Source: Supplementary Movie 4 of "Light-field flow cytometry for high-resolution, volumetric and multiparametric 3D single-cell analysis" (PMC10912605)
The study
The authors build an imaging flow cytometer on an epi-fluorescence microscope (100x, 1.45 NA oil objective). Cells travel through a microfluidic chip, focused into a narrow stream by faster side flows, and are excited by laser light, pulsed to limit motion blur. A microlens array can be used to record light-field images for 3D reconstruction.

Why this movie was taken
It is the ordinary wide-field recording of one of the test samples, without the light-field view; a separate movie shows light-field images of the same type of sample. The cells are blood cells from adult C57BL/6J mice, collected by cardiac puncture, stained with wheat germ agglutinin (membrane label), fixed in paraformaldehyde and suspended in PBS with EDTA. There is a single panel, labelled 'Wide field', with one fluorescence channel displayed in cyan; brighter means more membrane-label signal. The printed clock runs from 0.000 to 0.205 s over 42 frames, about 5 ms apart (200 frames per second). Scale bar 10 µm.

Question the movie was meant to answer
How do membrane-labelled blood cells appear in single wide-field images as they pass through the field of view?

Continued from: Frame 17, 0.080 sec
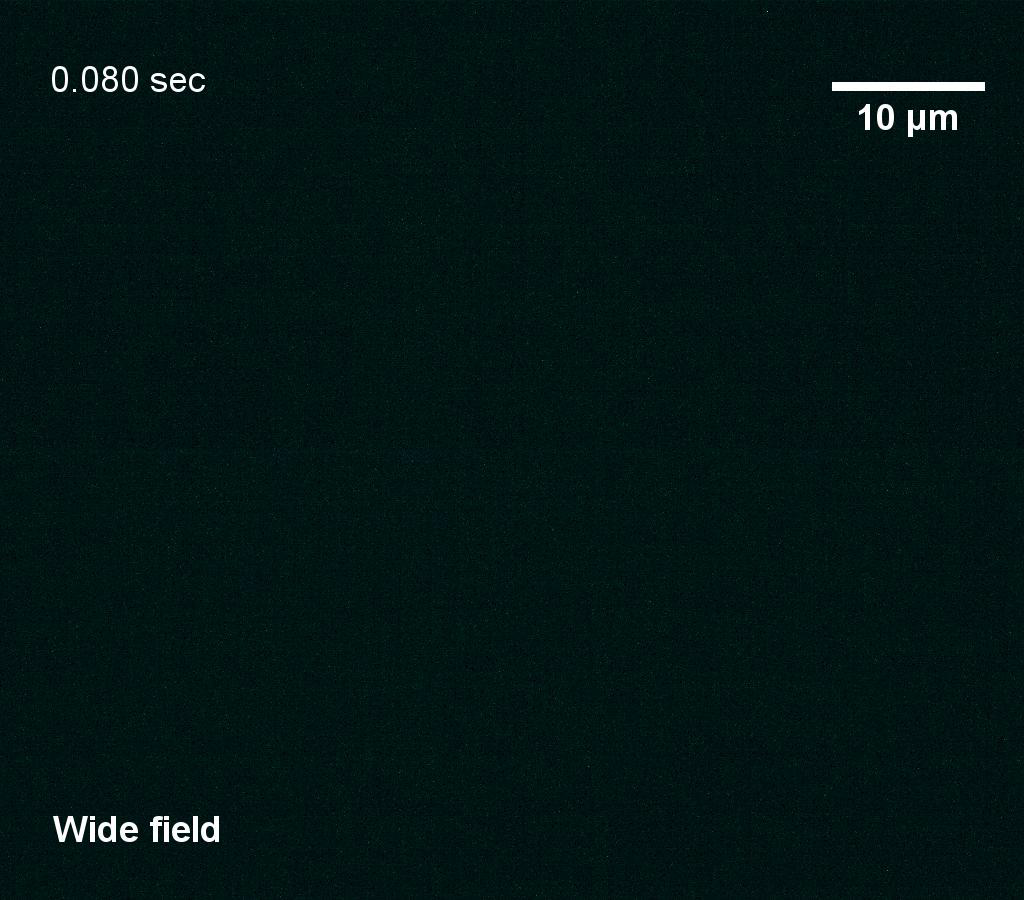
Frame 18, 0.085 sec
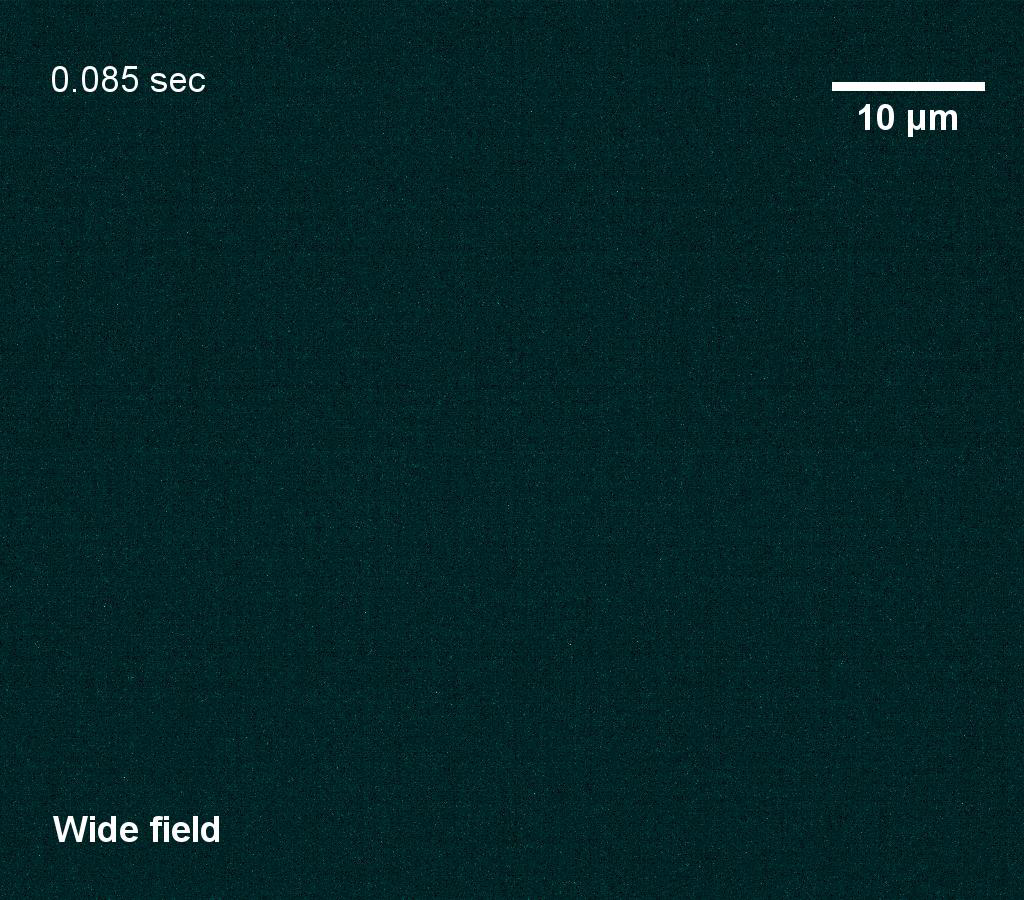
No recognisable cell is in view, so the gap that began at 0.075 s now spans three exposures. The background has risen evenly along with its noise, as expected once the stray bright spot of the last exposure no longer sets the display scale; it says nothing about wheat germ agglutinin on nearby cells.

Chance spacing is a poor explanation for a second gap of the same length as the one at 0.030–0.040 s. Occupied exposures usually hold several cells, and a 35–42 µm step lets each exposure sample a good deal of fresh stream, so three empty ones in a row would be uncommon for independently scattered cells. A supply that pulses is possible, but it would not remove an upstream cell that should still have been crossing the field at 0.075 s. Lapsing excitation, or laser pulses missing the exposures, is therefore the likelier cause, although the frames do not show the laser directly. Two gaps are too few to establish a rhythm.

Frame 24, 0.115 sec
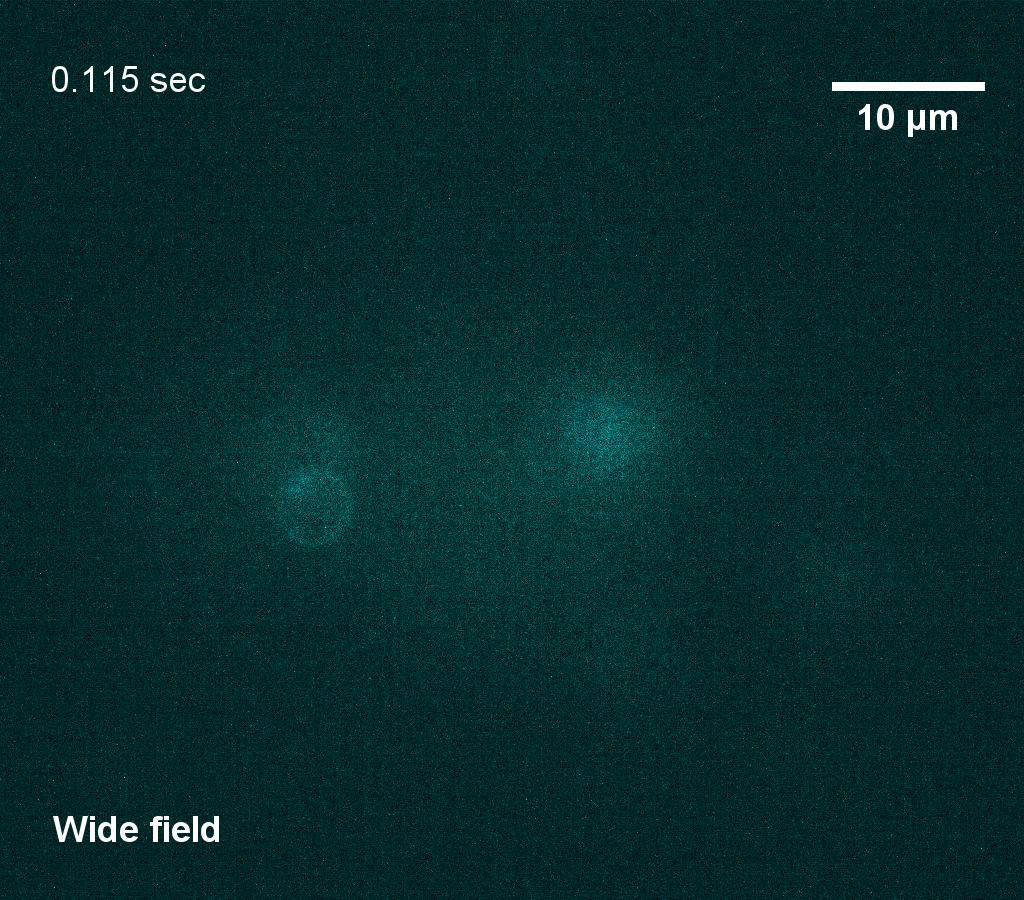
The stream is visible again from 0.090 s, and several cells now show that wheat germ agglutinin can appear unevenly on a cell. At 0.100 s at least five cells passed together, two near focus as ovals of about 5–6 by 4 µm, probably tilted red cells. One carried a compact bright spot inside its rim and the other a weaker bright patch along one side. These could be the steep wall of a dimple or a membrane fold fixed in place, where more label lies along the light path. An attached platelet, or internal label in a small white cell, is also possible. A faint spot far upstream at 0.095 s, 33–34 µm before the strong one, may be the same cell entering.

At 0.105 s another oval cell held a bright streak; it cannot be either oval of 0.100 s, because the flow would have carried both far downstream of it.

At 0.110 s broad haze and a few faint, defocused cells were present, so supply continued. Now a ringed cell about 5 µm across, compatible with a red cell or small lymphocyte, passes near a brighter defocused one. It has a small bright patch on its rim, to which a blurred cell beside it may add light.

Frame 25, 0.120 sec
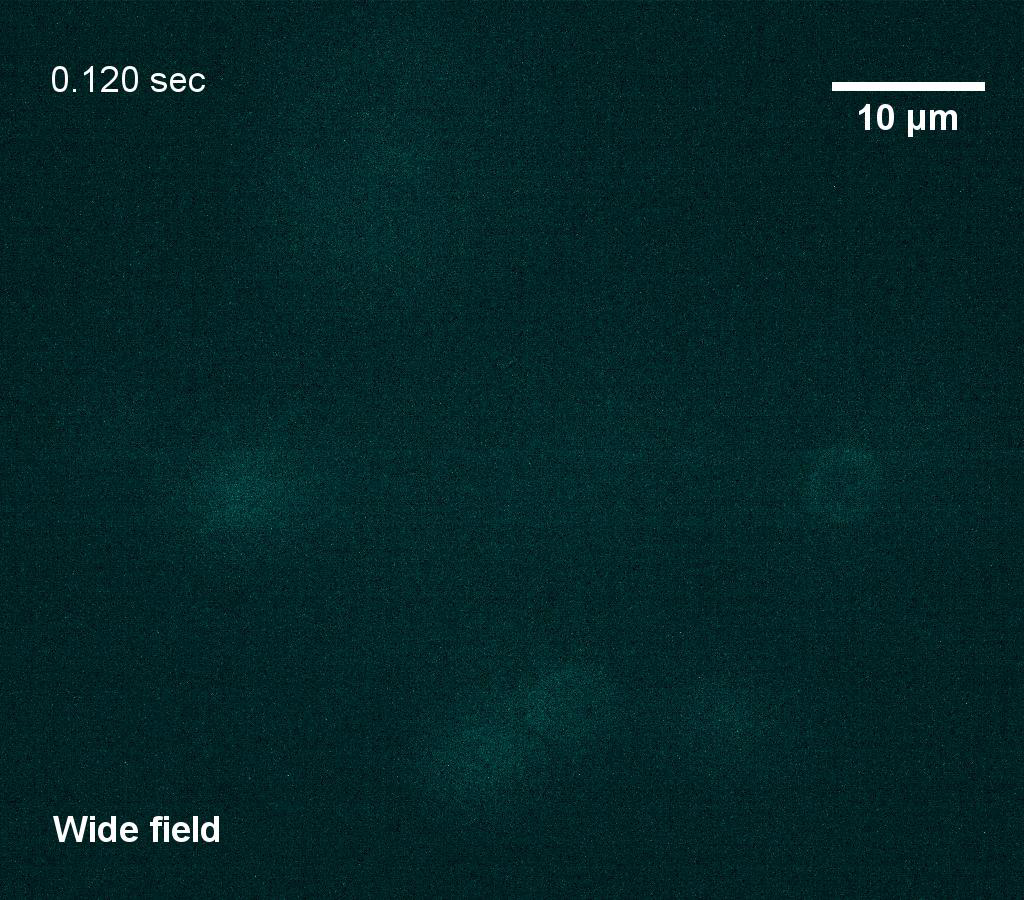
The flow has carried the ringed cell of 0.115 s about 35 µm downstream in 5 ms, or 7 mm/s. The cell nearest to focus is now a ring of the same size, about 5 µm across with a dark centre, at just the step and direction shown by earlier pairs, and it again has a brighter arc on its rim. The arc sits roughly 45° farther round, so the fixed cell may have turned in the shear, though the signal is weak. It is fainter here, toward the margin of the field, and the hazy neighbour is no longer beside it, as expected if that cell lay at another depth and moved at another speed. A tilted or partly rounded red cell fits, as does a small lymphocyte. The same step would have taken the bright defocused cell out of view.

Two other cells pass side by side, one with a faint oval outline, the other more blurred, so they probably lie at different depths and may only overlap in projection, although lectin bridging would allow a true doublet.

The background dimmed together with its noise, so display scaling explains it and no loss of label is implied.

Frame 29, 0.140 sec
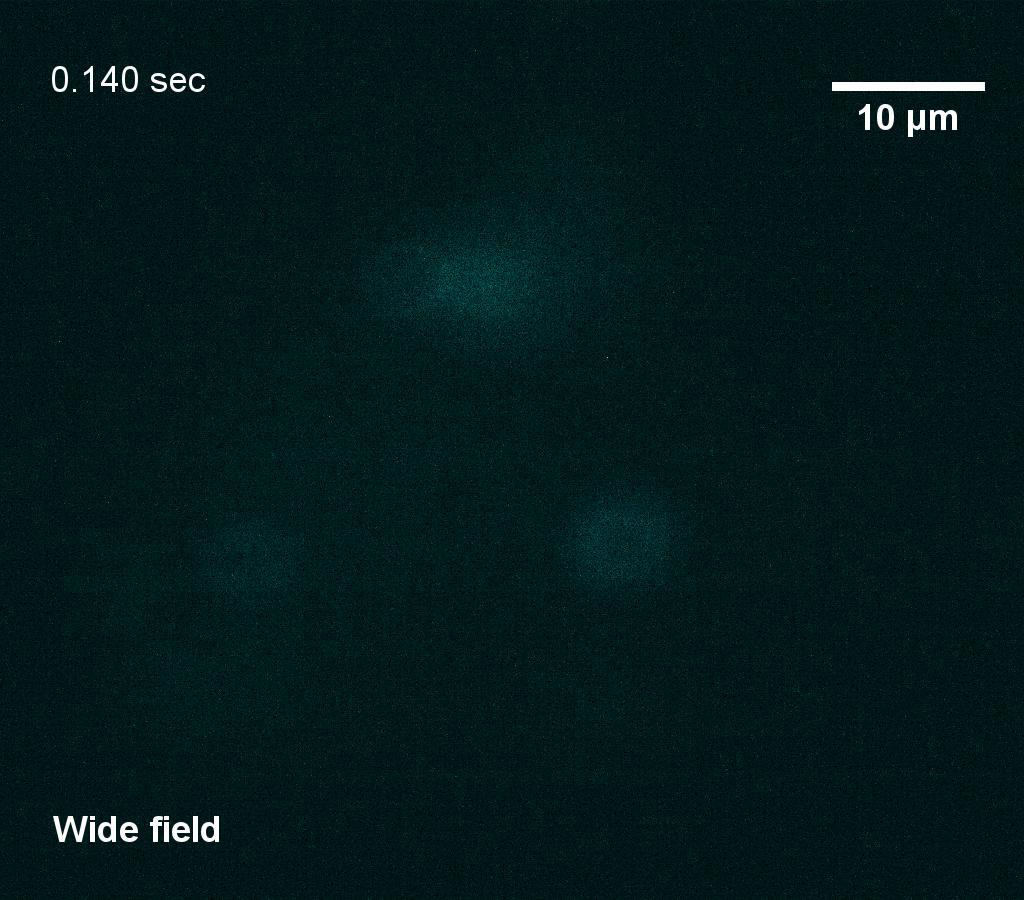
Cells disappear for three successive exposures, from 0.125 to 0.135 s, and are now visible again. As at 0.075 s, transport does not explain the loss. A bright defocused cell far upstream at 0.120 s should have been well inside the field 5 ms later after a 35–42 µm step, yet only a faint residue in the cells' old places remains. A lapse in excitation, or in its timing with the camera, is likelier than a stream that emptied.

This is the third such gap, each three exposures long, and the gaps began near 0.030, 0.075 and 0.125 s, so the interruption may recur every 45–50 ms. The 0.110 s exposure does not break that pattern, since it held faint cells. Another gap near 0.170–0.175 s would support a rhythm.

Of the cells now visible, the brightest has a core about 6 µm wide with weaker label extending to one side, probably a second cell overlapping it at another depth or bound to it. A softer disc, 6–7 µm across, and a fainter cell fit defocused red cells or small lymphocytes.

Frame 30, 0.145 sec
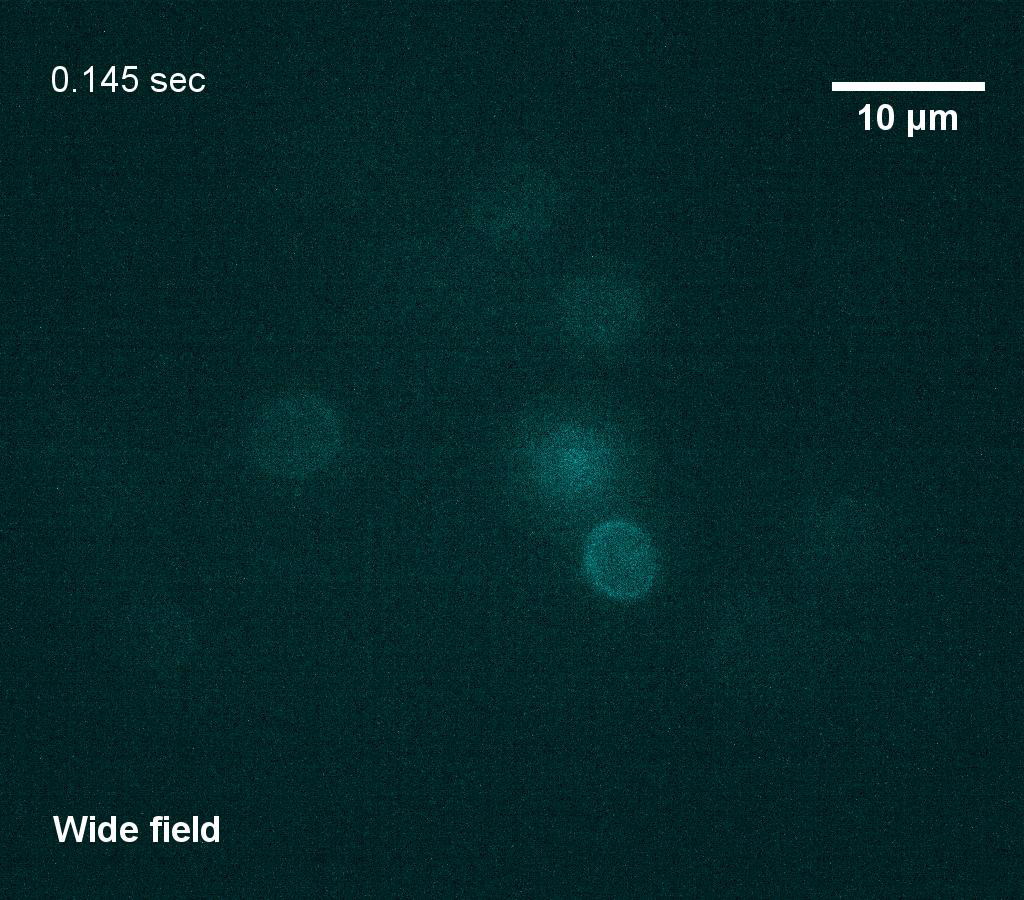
The stream remains visible after the gap, with at least five cells passing at several depths. One is the sharpest since the gap, a nearly round cell about 5 µm across, with wheat germ agglutinin tracing its rim and weaker label over its face. It is narrower than a flat mouse red cell, so it may be a red cell partly rounded by fixation or tilted, or a small lymphocyte. A fainter ringed cell about 6 µm wide fits a face-on red cell better.

The bright, rimless cell beside the sharp one lies about 7 µm away, centre to centre. That exceeds the 5–6 µm expected for touching cells of these sizes, so lectin bridging is unlikely here.

The sharp cell appears almost where a softer disc lay 5 ms ago, but the flow has not stopped: the fainter cell of 0.140 s probably reappears as a blur about 38 µm downstream (7.7 mm/s), so the sharp cell arrived there by chance. Cells and background were rescaled together between exposures, so displayed brightness cannot rank label content from one to the next.

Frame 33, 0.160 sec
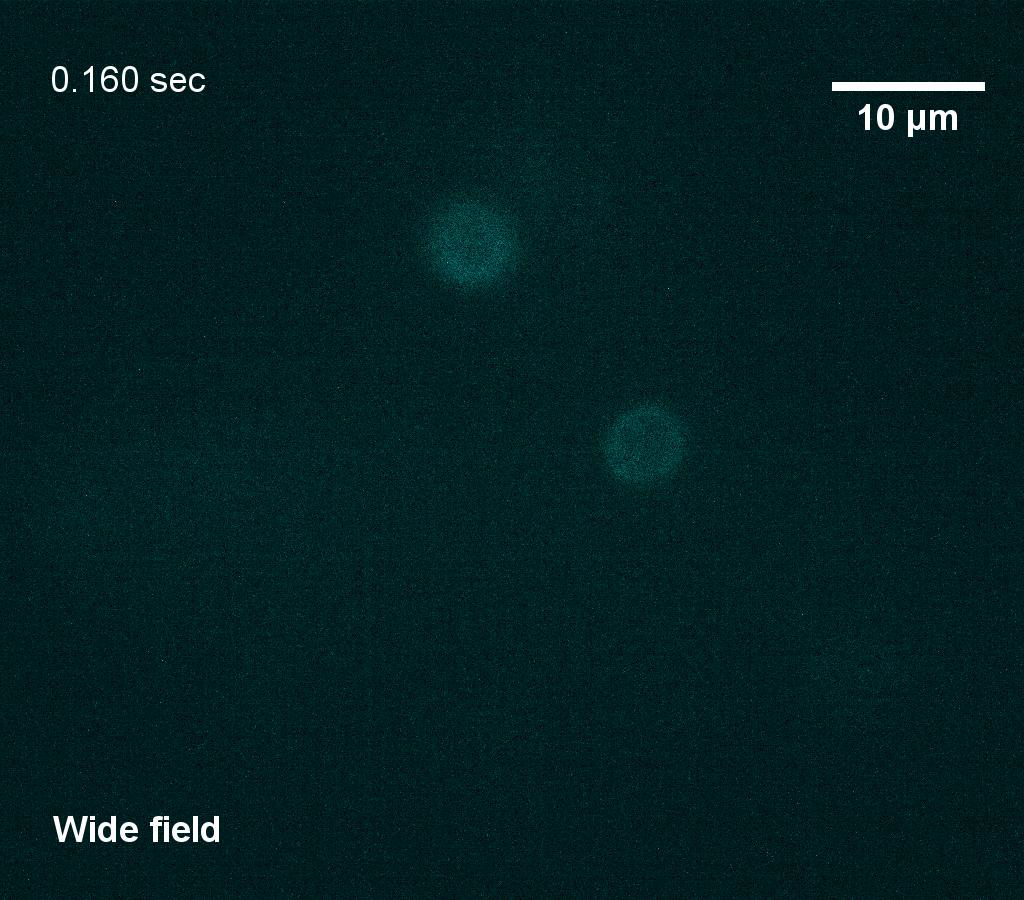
The flow keeps resupplying the field, and within one exposure of 0.145 s the sharp ringed cell's place is empty apart from faint residue, so it was not stuck. At 0.150 s at least six cells pass. One weakly ringed cell probably came from a faint upstream cell of 0.145 s, about 35 µm away, and it brightened as it moved inward. The brightest blur merges with fainter ones beside it, probably overlap in projection, though lectin-bridged cells are possible. A small faint cell carries label in bands meeting at an angle, perhaps a folded or tilted red cell. At 0.155 s at least three dim, defocused cells remain, so supply thins without stopping. Now two round cells, about 5–6 µm across with soft rims, fit near-face-on red cells or small lymphocytes.

No cell in these four exposures is cut by the field edge, although flow should place some there, and matched cells look dimmer near the margins. Laser excitation probably weakens toward the edges, so a cell can fade from view before it leaves the field. The possible gap at 0.170–0.175 s remains to be tested.

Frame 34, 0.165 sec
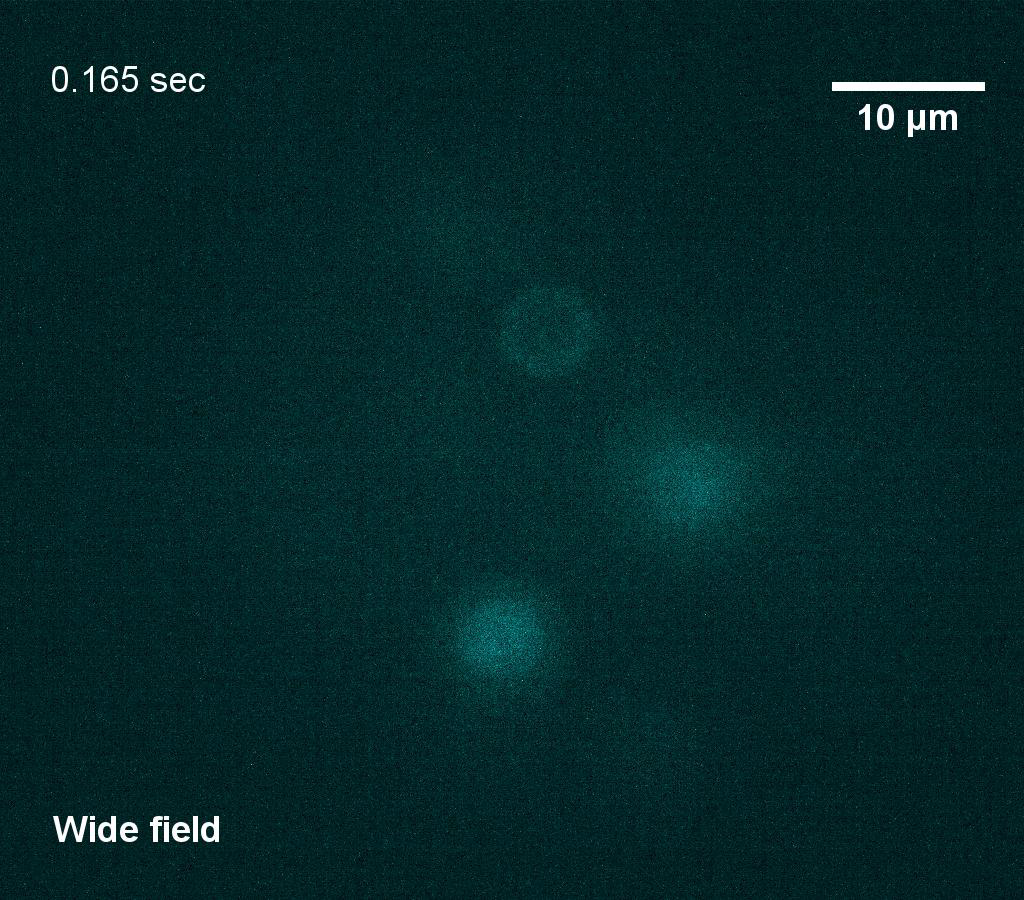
The stream is still well supplied just before the predicted gap, bringing three clear cells and at least two faint hazes. The 0.160 s pair would have been carried out of view by a 35–42 µm step, so these are new cells; one of the bright ones may be a very faint blur that lay near the upstream margin 5 ms ago, about 40 µm away.

One cell near focus is a ring about 6 µm across, with a dark zone inside the rim and perhaps weak signal at its centre. A face-on biconcave red cell fits well, but the central signal is close to noise and could come from its blurred faces, so a small lymphocyte remains possible.

The other two glow more strongly despite lying out of focus. Because all three share one exposure at similar distances from the field centre, display scaling or lateral laser falloff is unlikely to explain this. Each probably contains more wheat germ agglutinin in total, as a white cell or overlapping cells might, unless excitation differs with depth. All three lie over 13 µm apart, so lectin is not bridging them.

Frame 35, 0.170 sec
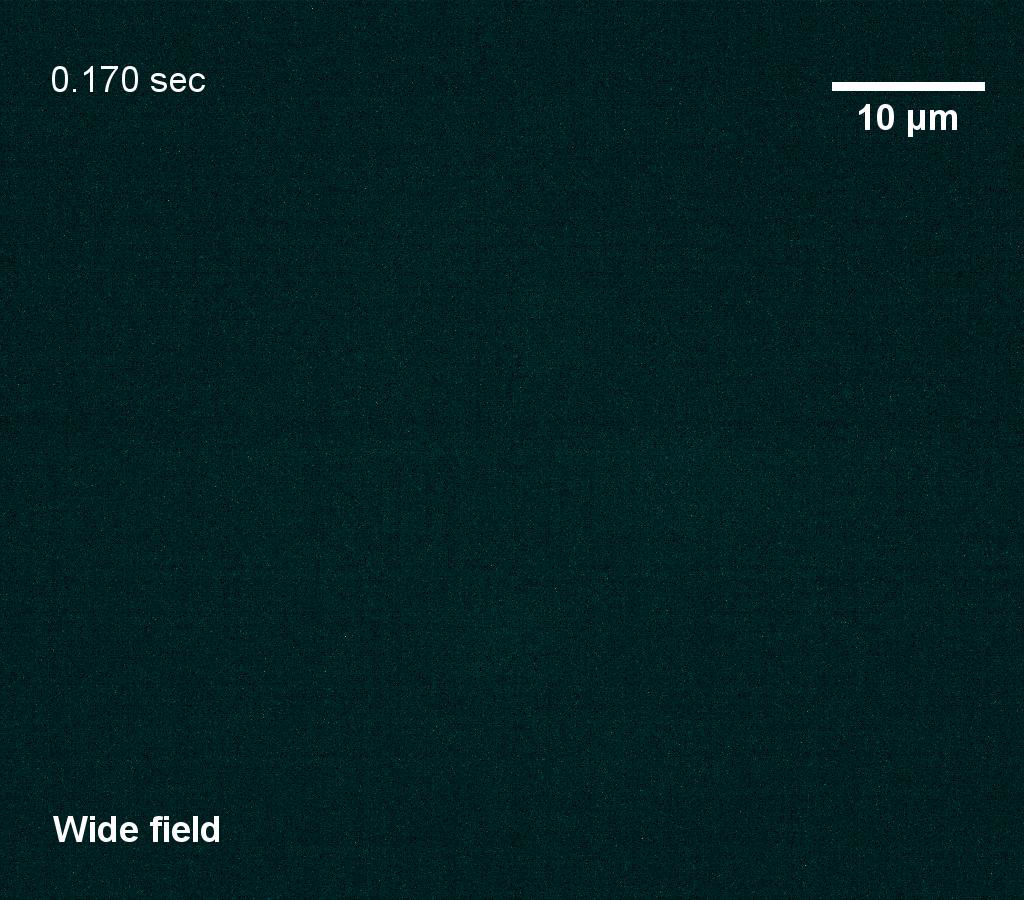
The system again shows no recognisable cell, just where a 45–50 ms rhythm predicted a gap. Gap starts now fall near 0.030, 0.075, 0.125 and 0.170 s, so a recurring cause is much likelier than chance spacing, although four is still a small sample.

The ringed cell and both brighter cells are gone except for a faint residue in exactly their old places. Fixed cells should not shed all their bound wheat germ agglutinin in 5 ms, so the blood cells themselves probably did not change. Here a step of 35–42 µm could have taken all three to the dim margin or beyond, so their loss alone does not separate the causes. What does is the earlier gaps, where upstream cells that should still have been crossing the field were missing. A periodic lapse in excitation, such as laser pulses drifting out of step with the camera, therefore fits better than a pulsing supply, though the frames do not record the laser. The darker background follows the display scale.

Cell-free frames therefore cannot be used to count blood cells or estimate their concentration.

